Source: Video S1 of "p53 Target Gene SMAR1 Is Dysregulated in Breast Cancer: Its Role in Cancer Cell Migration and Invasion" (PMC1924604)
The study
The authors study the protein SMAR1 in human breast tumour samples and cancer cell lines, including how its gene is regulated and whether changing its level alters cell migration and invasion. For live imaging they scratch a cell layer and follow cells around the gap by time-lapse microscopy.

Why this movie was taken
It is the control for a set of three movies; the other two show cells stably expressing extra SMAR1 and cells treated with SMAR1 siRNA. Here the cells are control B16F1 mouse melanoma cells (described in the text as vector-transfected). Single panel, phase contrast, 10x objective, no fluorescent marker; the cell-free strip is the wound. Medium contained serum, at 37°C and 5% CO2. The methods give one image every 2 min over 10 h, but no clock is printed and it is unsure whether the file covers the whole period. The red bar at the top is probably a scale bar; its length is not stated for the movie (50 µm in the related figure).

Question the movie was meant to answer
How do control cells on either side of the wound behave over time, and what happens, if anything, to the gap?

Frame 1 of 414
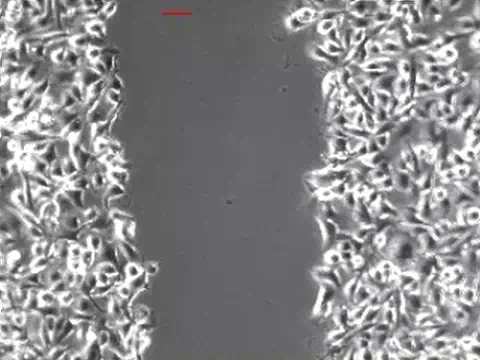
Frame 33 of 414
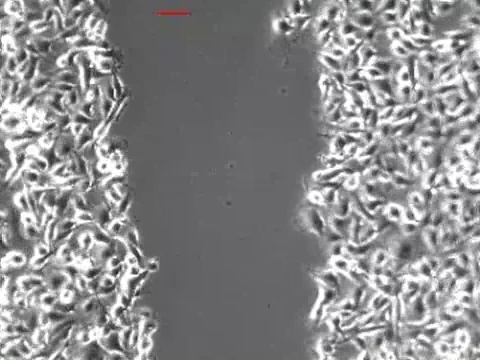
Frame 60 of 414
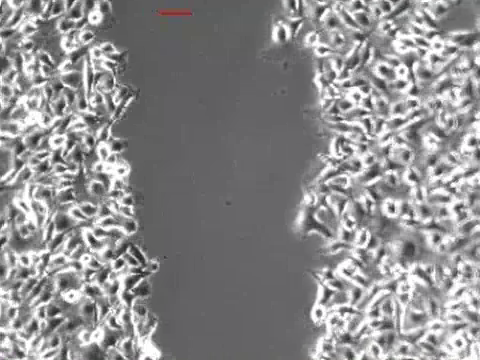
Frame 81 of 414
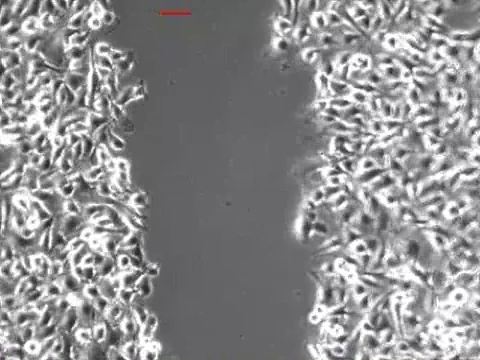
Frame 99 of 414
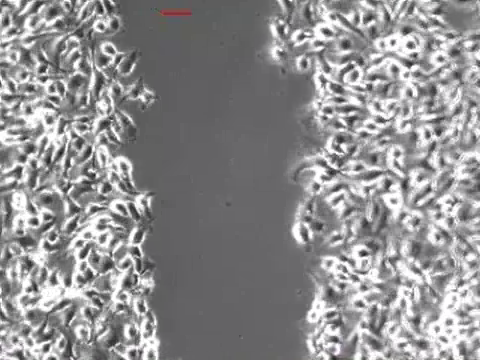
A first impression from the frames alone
A giant flat cell may have been present from the start, then rounded up and split three ways. The notes follow a dark granular body from about frame 168 that becomes rounder and splits abruptly near frame 225 into three dark-centred parts. Seen again: a diffuse dark centre in a thin, pale area sits at nearly the same place from frame 1 through about frame 83. I cannot follow it continuously from about 95 to 160. If it is one object, the sequence is flat, then enlarged and granular, then smooth and round, then three persistent parts. That order fits a very large adherent cell entering mitosis and dividing multipolarly better than a dying cell or vacuole (inference). Tumour lines are known to contain polyploid cells with extra centrosomes, but nothing here shows DNA or spindle poles. The staying power of the three parts suggests at least short-term viability.

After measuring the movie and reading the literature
Giant cell rounds, shows three lobes, may rejoin
In the control melanoma movie one unusually large cell (1 cell, 1 event) rounds up, is briefly pinched into three lobes, and then seems to draw back into one uneven body instead of leaving three separate daughter cells.

This rests on 1 event in 1 of 3 movies, and the labels that would prove mitosis or a multipolar spindle do not exist. The first reader saw a flat giant cell round up and split into three lasting parts. The rounding and a three-lobed stage are in the pixels. The lasting three parts are not, and the link to the flat cell is unproven.

Most images are shown three times, leaving 139 distinct views. A dark, nucleus-like spot in a thin pale area is visible from frame 1 to about 99, and a faded grainy patch stays near that place until about 156. By eye this could be one cell. The tracking test did not decide: forward and backward tracks disagree and close no better than random patches.

At 168 a large grainy oval is present. It becomes a smooth round body by 183-207, with a dark area of 186-209 px against a median of 32 and a 99th percentile of 126 for ordinary ringed cells. Between 207 and 213, earlier than reported, it becomes lobed. Three minima are resolved in 5 of 5 images at 213-225 but in 4 of 20 at 228-285; two lobes share a shallow neck. The field shows no jump then.

From 288 the remaining gap closes, depth 51 to 12 by 306-309. Is this only overlap in a thick, defocused layer? Of 70 comparable pairs at that time 2 merged, 30 stayed apart and 38 were lost; over later frames 26 merged against 255 apart, 488 lost. Merging is uncommon but not unique. Against a clean single cell, 17 of 21 images at 312-372 keep shallow multiple minima, which could be several nuclei in one cell or several cells. No three cells ever move apart.

The best reading is an attempted multipolar division with furrow regression, at about even odds. Cause and mechanism are inferred. Overlapping daughters, blebbing and an unrelated cell remain possible. Neither companion movie gave a second case, but the screen was weak, so nothing can be said about SMAR1.

The paper uses the movie only for migration; Fig 6D is its end by eye and marks nothing here, and Fig S5 shows other cells. The sequence is known: confined HeLa cells make three or four daughters that sometimes re-fuse, and spontaneous tripolar mitosis with cytokinesis failure is shown in MCF10A. What is left is one unlabelled B16F1 example, a new case of a known kind. Refilming with histone and membrane markers would settle it.

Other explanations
1. Daughters or lobes stay separate but overlap in the layer, about 17%. For: 17 of 21 late images keep shallow multiple minima; 26 of 281 resolved control pairs also merge. Against: most resolved control pairs stay apart; smooth common outline at 321-339.

2. Viable, lasting three-way division (first reader), about 10%. For: three minima in 5 of 5 images at 213-225. Against: 4 of 20 afterwards, no separation.

3. Blebbing, dying or failed rounding without mitosis, about 15%. For: grainy stage, unequal lobes, weak halo. Against: no fragmentation; lobes last about 30 images.

4. Vacuole, cell-in-cell, or an unrelated cell moving over the spot, about 10%. For: sudden appearance at 168. Against: dense dark body with lasting lobes.

Separate question: early flat patch and later body are one cell, about 60% by eye only; the tracking test does not decide it.

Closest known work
Nearest: PMC3382600 (opened): HeLa under mechanical confinement make three- or four-daughter divisions whose daughters sometimes re-fuse. Same visible sequence; differs in cell line and imposed confinement. What is left as new: one unlabelled, untreated B16F1 example.

PMC13325660 (opened): spontaneous tripolar mitosis at about 1-2% in MCF10A, with cytokinesis failure giving polyploid cells, shown with DNA label and sequencing. Same proposed mechanism.

PMC6721694 (opened): cytokinesis failure (0.3-0.4% in control), cell fusion and multipolar division in human cancer lines, with and without heat.

PMC3208627 (opened): filmed multipolar mitosis of mouse tetraploid 3T3 and MEF cells; drug-induced, not melanoma.

PMC9957731 (opened): giant ovarian cancer cells with multipolar endomitosis without cytokinesis, labelled for chromatin and spindle; differs in that no daughters appear and re-merge.

Searches for B16 giant, multipolar or multinucleate cells gave no B16 case in titles and abstracts.

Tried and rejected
Tracking to prove identity over frames 95-160: not decisive.

Size screen for other giant round cells: candidates near (389,72), (102,280), (376,114), (371,342) in the main movie and (99,111) in S2 viewed; none showed rounding then three lobes. Other flagged candidates were not viewed.

Automatic search for ordinary two-way splits: three weak candidates, not usable.

Optical-merging control: a first run returned nothing, the rerun worked; merging uncommon but not unique.

Splice or jump artefact: none at the event; repeated frames are real.

